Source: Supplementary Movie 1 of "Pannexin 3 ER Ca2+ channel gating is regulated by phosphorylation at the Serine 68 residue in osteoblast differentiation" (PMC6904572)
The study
The authors use C2C12 cells (a mouse line that can be driven towards bone-forming cells) to ask how Panx3 channels are controlled, comparing cells stably carrying an empty vector, normal Panx3, or Panx3 with serine 68 changed to alanine.

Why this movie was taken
It is the empty-vector (pEF1) control in a test of calcium passage between cells. Cells in a glass-bottomed dish were loaded with Fluo-4 (a calcium indicator, brighter when calcium rises) and NP-EGTA (caged calcium), then placed in calcium-free saline. A two-photon laser at 730 nm was focused on one cell to uncage calcium. Single panel, 512 x 512 pixels, 50 frames. Fluorescence is shown in false colour, apparently blue for low and red for high; no colour key is given. Frame interval and scale are not stated.

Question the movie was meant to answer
After calcium is uncaged in one cell, does the calcium signal change in that cell or in others, and if so when and where?

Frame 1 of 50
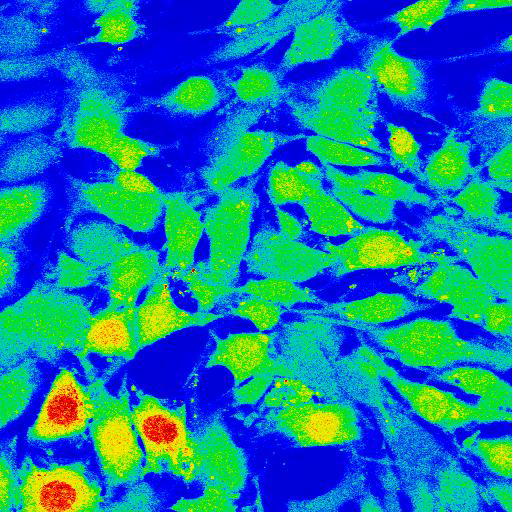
These C2C12 cells form a nearly confluent sheet of spindle-shaped and polygonal cells, many touching neighbours, so calcium could in principle pass between them. At rest, pumps in the plasma membrane and endoplasmic reticulum keep cytosolic calcium near 100 nM. A local rise can spread directly through gap junctions, or indirectly if released ATP triggers store release in neighbours. In other work, Panx3 has been reported to act as an ER calcium channel, an ATP-releasing hemichannel and a gap junction. These empty-vector cells test what happens without added Panx3. The laser will free calcium from NP-EGTA in one cell; because the saline lacks calcium, any rise elsewhere should come from that cell or from internal stores, not from entry.

Most cells show low to moderate Fluo-4 signal, consistent with rest. A small group is much brighter, most strongly over a rounded central region that is probably the nucleus and the thickest part of the cell. Fluo-4 is not ratiometric, so heavier dye loading, thickness or stressed cells with raised calcium could each explain this. Bright specks are probably dye trapped in vesicles, or debris. No cell can yet be identified as the uncaging target, and one frame cannot show a response.

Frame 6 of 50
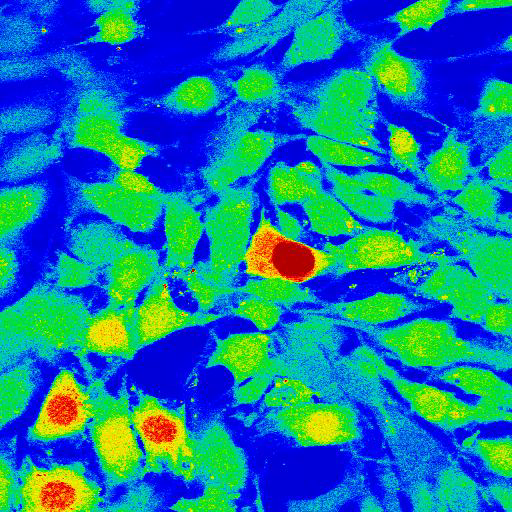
Uncaging has now loaded one cell with calcium. After staying at its low resting level through frame 5, a moderately dim cell near the middle of the sheet lights up at frame 6 over its nucleus and most of its body, so the 730 nm pulse very probably fell on it and split its NP-EGTA. The freed calcium has not yet reached the whole cell: the base of its tapered process is only partly raised and the tip is still at rest, although they lie level with the bright nucleus and were scanned at the same moment. Release from its own ER may have added to the rise, but this movie cannot separate the two sources.

The rounded nuclear region is brightest and looks saturated, so the peak there cannot be measured. Calcium enters through nuclear pores, and Fluo-4 often glows more strongly in nuclei; the laser may also have been aimed there.

The rise stops at the cell's edge: adjacent cells, including the one facing its tapered end, remain at their earlier levels. No passage is visible yet, though a delayed response remains possible. The cells that were bright at rest stay bright, which argues against brief calcium spikes.

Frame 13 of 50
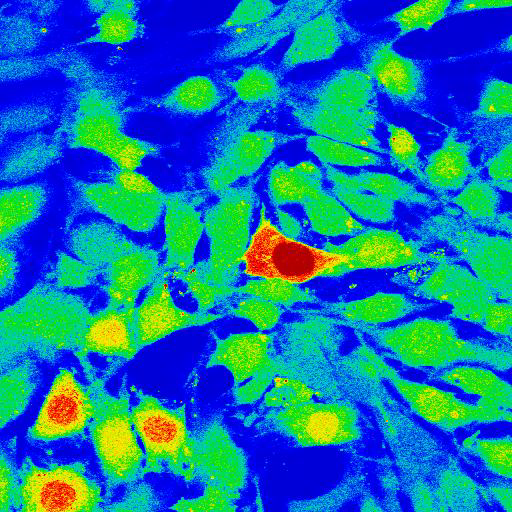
The target cell finishes filling with calcium, then begins clearing it slowly. Its tapered process, still low at the tip in frame 6, fills by frame 7, and so does a thin spike on its other side, while the cytoplasm behind the nucleus brightens further to a plateau. Calcium therefore took about one frame longer to reach the far ends. Diffusion from the uncaging site, slowed by binding to buffers, probably explains the lag, perhaps with some ER release.

Fluo-4 signal falls first in the process, from about frame 8, and then from about frame 11 in the cytoplasm behind the nucleus, but stays far above rest. The narrow process has more membrane for its volume, so its pumps may act faster. ER and plasma-membrane pumps, mitochondria and intact NP-EGTA are probably removing free calcium; bleaching could contribute. The nucleus still looks saturated, hiding any modest fall there.

One touching neighbour now responds faintly. The small cell lying along the target's flank brightens across its body from about frame 10 and is highest around frames 12 and 13, by less than a tenth of the target's cytoplasmic rise. It lags the target's peak by several frames and does not fade with distance inside the cell, so stray glow from the target is unlikely; a small leak through junctions, or a weak ATP response, would fit. The cell at the process tip shows no rise in its body.

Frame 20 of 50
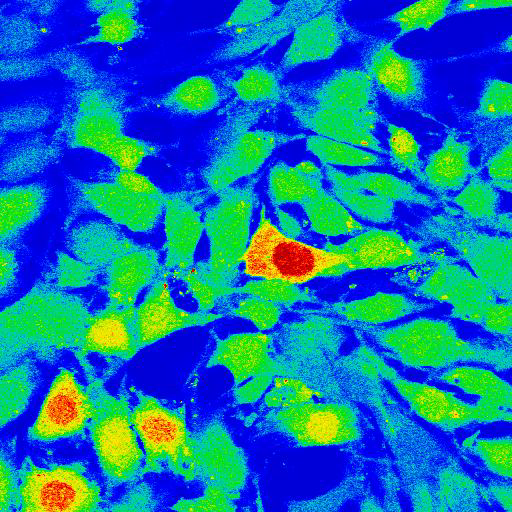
The target cell keeps clearing its calcium, and the fall now shows in the nucleus too. Fluo-4 signal drops steadily through the cytoplasm and tapered process, while the nucleus comes off its saturated plateau from about frame 15 and turns grainy by frame 20. Saturation hid the start of that fall, so the nucleus need not truly lag. Calcium probably leaves it through nuclear pores to reach pumps and buffers outside. No second surge interrupts the decline, so these frames give no sign of renewed store release.

The distant cells that were bright at rest also dim slightly, although the laser did not target them. Bleaching therefore probably explains part of the target's loss, but its cytoplasm falls further than theirs, which favours real calcium removal.

The faint rise in the small cell along the target's flank fades from about frame 16 and is back at rest by about frame 18, so that neighbour cleared its small load while the target was still high. Other neighbours, including the cell at the process tip, show no sustained rise. With the target's calcium falling, the drive for direct passage is weakening, though a delayed ATP-triggered response remains possible.

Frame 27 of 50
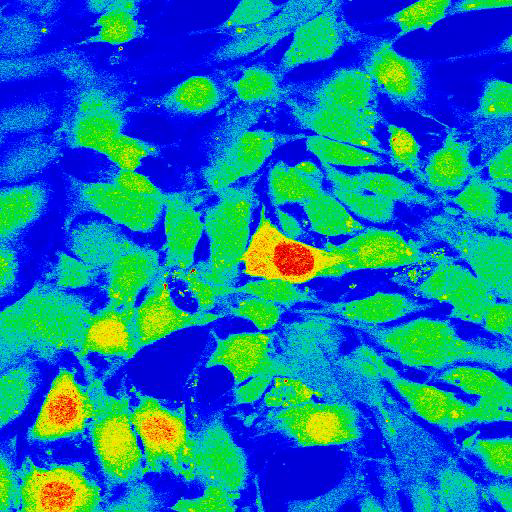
The target cell is still lowering its calcium, smoothly and without a second surge. Fluo-4 signal falls in nucleus and cytoplasm together, which fits calcium moving through nuclear pores towards pumps and buffers outside. The nucleus stays brighter, but so do the nuclei of the untouched bright cells, so this contrast probably reflects dye behaviour or cell thickness more than trapped calcium. The far end of the tapered process has dimmed to nearly its neighbour's level; its large membrane area for its volume may help pumps there. The distant bright cells change little over this interval, so bleaching probably explains only a small part of the target's loss.

The main cell body remains well above its earlier rest, suggesting a large load and slow removal. Neighbours, including the one at the process tip, stay flat. This does not prove that they are uncoupled: their own intact NP-EGTA could absorb a small inflow before Fluo-4 reported it.

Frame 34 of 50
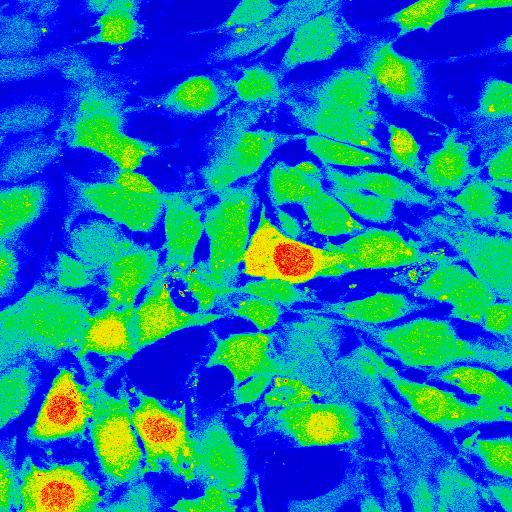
The target cell is still bringing its calcium down, slowly and without a second surge. Fluo-4 signal slips a little further in both nucleus and cytoplasm, and the base of the tapered process now dims towards the level already reached at its tip. The cell body stays well above rest. In calcium-free saline, entry through store-operated channels cannot sustain this tail; calcium coming back off buffers, or out of mitochondria that took it up earlier, is a more likely source. The cell keeps its outline and its dye, so the laser probably did not grossly rupture its membrane.

The distant bright cells show no matching loss, so bleaching again explains little of the target's decline. Neighbours, including the cell at the process tip, show no wave or transient. Some cells may be very slightly brighter, but not in order of distance from the target, which suggests focus or baseline drift rather than calcium passage. An ATP-triggered response usually appears within seconds to tens of seconds, but without a frame interval I cannot say whether that window has closed.

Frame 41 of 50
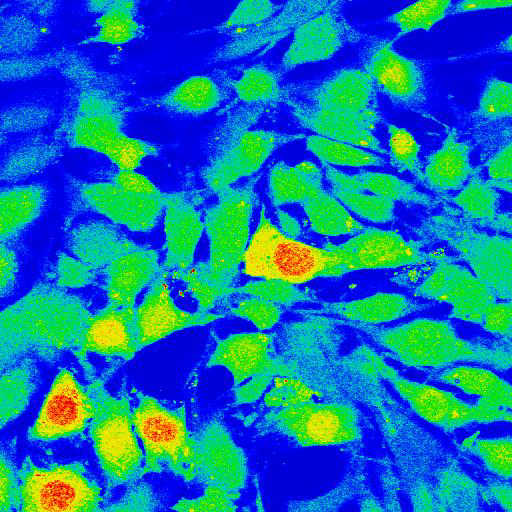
The target cell is still lowering its calcium, but only slightly over these seven frames. Fluo-4 signal in its nucleus slips to about the level of the untouched bright cells' nuclei, and the surrounding cytoplasm dims a little. Matching brightness does not mean matching calcium, because dye load and thickness differ; this cell began moderately dim, so it remains well above its own rest. Calcium returning from buffers or mitochondria could explain the slow tail, and so could pumps weakened by the large load or by laser damage. The movie cannot tell these apart.

Small dim spots in the cytoplasm beside the nucleus are probably organelles or vacuoles that exclude the dye.

The bright distant cells hold steady, so bleaching remains a minor factor. The neighbour at the process tip and the other adjacent cells show no new transient above flicker. After the faint early rise in one touching cell, these empty-vector cells give no further sign of calcium passage.

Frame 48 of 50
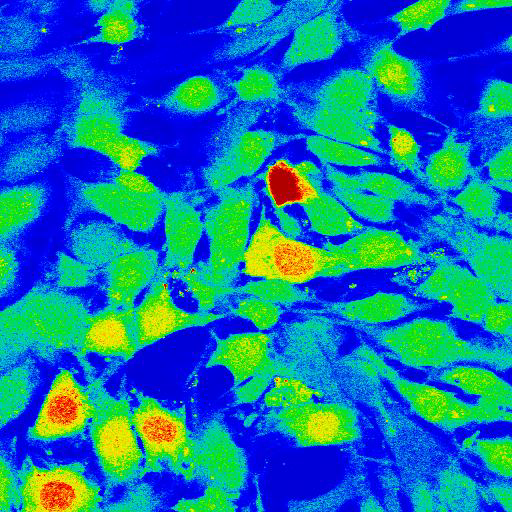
A second cell now undergoes a calcium surge, close to the original target. It is at rest through frame 45. At frame 46 Fluo-4 brightens at its tip nearest the target; parts of the same cell lying level with that tip, scanned at the same moment, brighten far less, so the surge really starts locally. By frame 47 much of the body is saturated, and at frame 48 the signal spreads farther, leaving a graded flank where calcium is probably still diffusing.

The starting point lies beside the end of a thin spike sent out by the original target, with a narrow gap visible between them, and next to the tip of a small dim cell. A fine contact or a very local signal is therefore possible. However, calcium in the spike is low and still drifting down, and the small dim cell does not rise, so simple inflow of calcium is a weak explanation.

Large ER release, spontaneous or locally triggered, would fit a start at one edge; calcium-free saline makes entry unlikely. A second, off-centre uncaging pulse is not excluded, but the study describes photolysis in one cell, and its Panx3 and serine-68-to-alanine recordings each show a single uncaging rise at frame 6. ATP from the first pulse looks late: in those recordings neighbours respond within two or three frames. The cause is unresolved.

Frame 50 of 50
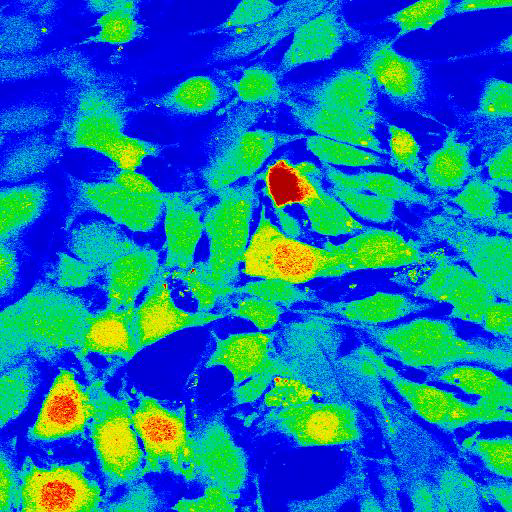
The second cell holds its high calcium to the end of the movie. Its main body stays saturated through frame 50, and the signal creeps a little farther into the graded flank, so calcium is probably still moving through buffered cytoplasm. The cells touching it, including the one against that flank, show no rise, so this second steep gradient produces no detectable passage, though only a few frames follow it.

The slow filling of the far end resembles the first target's response, but this does not settle the trigger. In the same study's Panx3 recording, a cell the laser did not target also climbs to saturation within about two frames, so an abrupt, intense rise does not need a laser pulse. Diffusing ATP looks less likely because cells nearer the first target stay flat, unless this cell is unusually sensitive. Spontaneous or locally triggered ER release and a second pulse both remain possible.

The first target barely changes and remains above its original rest. Overall, these empty-vector cells show large rises confined to two cells, one faint early transient in a touching neighbour, and no wave through the sheet; the second rise remains unexplained.

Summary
These empty-vector C2C12 cells kept nearly all of a large calcium load inside the cell that received it. Through frame 5 the sheet rested, with a few distant cells already bright. At frame 6 Fluo-4 rose steeply in one moderately dim cell near the middle, very probably because the two-photon pulse split its NP-EGTA; ER release may have added to it. Calcium reached the cell's tapered process by frame 7, about one frame after the body. The process began clearing at about frame 8 and the cytoplasm behind the nucleus at about frame 11; the nucleus left saturation around frame 15. Pumps, mitochondria and intact cage probably removed the calcium, while the steadier distant cells suggest that bleaching contributed little. The decline was smooth but incomplete: at frame 50 the cell was still above its own rest. One small touching neighbour rose faintly at about frames 10–16, then returned to rest; the cell at the process tip did not rise. At frame 46 a second cell surged, starting at its tip nearest the target, and stayed saturated to frame 50. Its trigger is unknown.

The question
The movie answers this partly. The signal clearly changes in the presumed target: it rises at frame 6, fills the process by frame 7, then falls slowly through frame 50. One touching neighbour shows a faint, delayed rise, less than a tenth of the target's, that may be a small leak; no wave spreads through the sheet. One other nearby cell responds strongly at frames 46–50, about 40 frames later. Local or spontaneous ER release and a second uncaging pulse are both possible, and I cannot rank them firmly. Without laser timing or the frame interval, I cannot call that rise passage or give delays in seconds. For comparison, in the study's Panx3 and serine-68-to-alanine recordings, neighbours rise clearly within two or three frames of uncaging and the response spreads through many cells. With one recording of each seen here, that contrast is only suggestive.

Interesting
1. The second surge begins locally, beside the end of a thin spike from the target, while the small cell between them stays flat. It could be ER release started by a fine contact, spontaneous release, unusual ATP sensitivity or another laser pulse. Confidence is high that it occurred and started at one edge, low on cause. Check the laser log, then repeat with apyrase, a P2 receptor blocker, or thapsigargin-emptied stores.

2. The target stays above rest for at least 44 frames, whereas the targets in the Panx3 and serine-68-to-alanine recordings return close to rest by their last frames. A larger load, little outflow to neighbours, calcium returning from buffers or mitochondria, overloaded pumps, or laser damage could explain this. Confidence is high in the slow decline, low in mechanism. Vary uncaging dose, compare SERCA and mitochondrial uptake inhibitors, and expose cells without NP-EGTA to the same laser.

3. Only one touching neighbour responds, and only faintly. C2C12 cells make connexin 43, and differentiating ones pass dye between cells (PMC5457768), so weak native coupling is plausible; intact NP-EGTA in the neighbours may also absorb a small inflow. Confidence is moderate that the faint rise is real, low that it came through junctions. Repeat it over many targets, test dye transfer or electrical coupling between pairs with and without a gap junction blocker, and load the cage into only one cell by patch pipette.

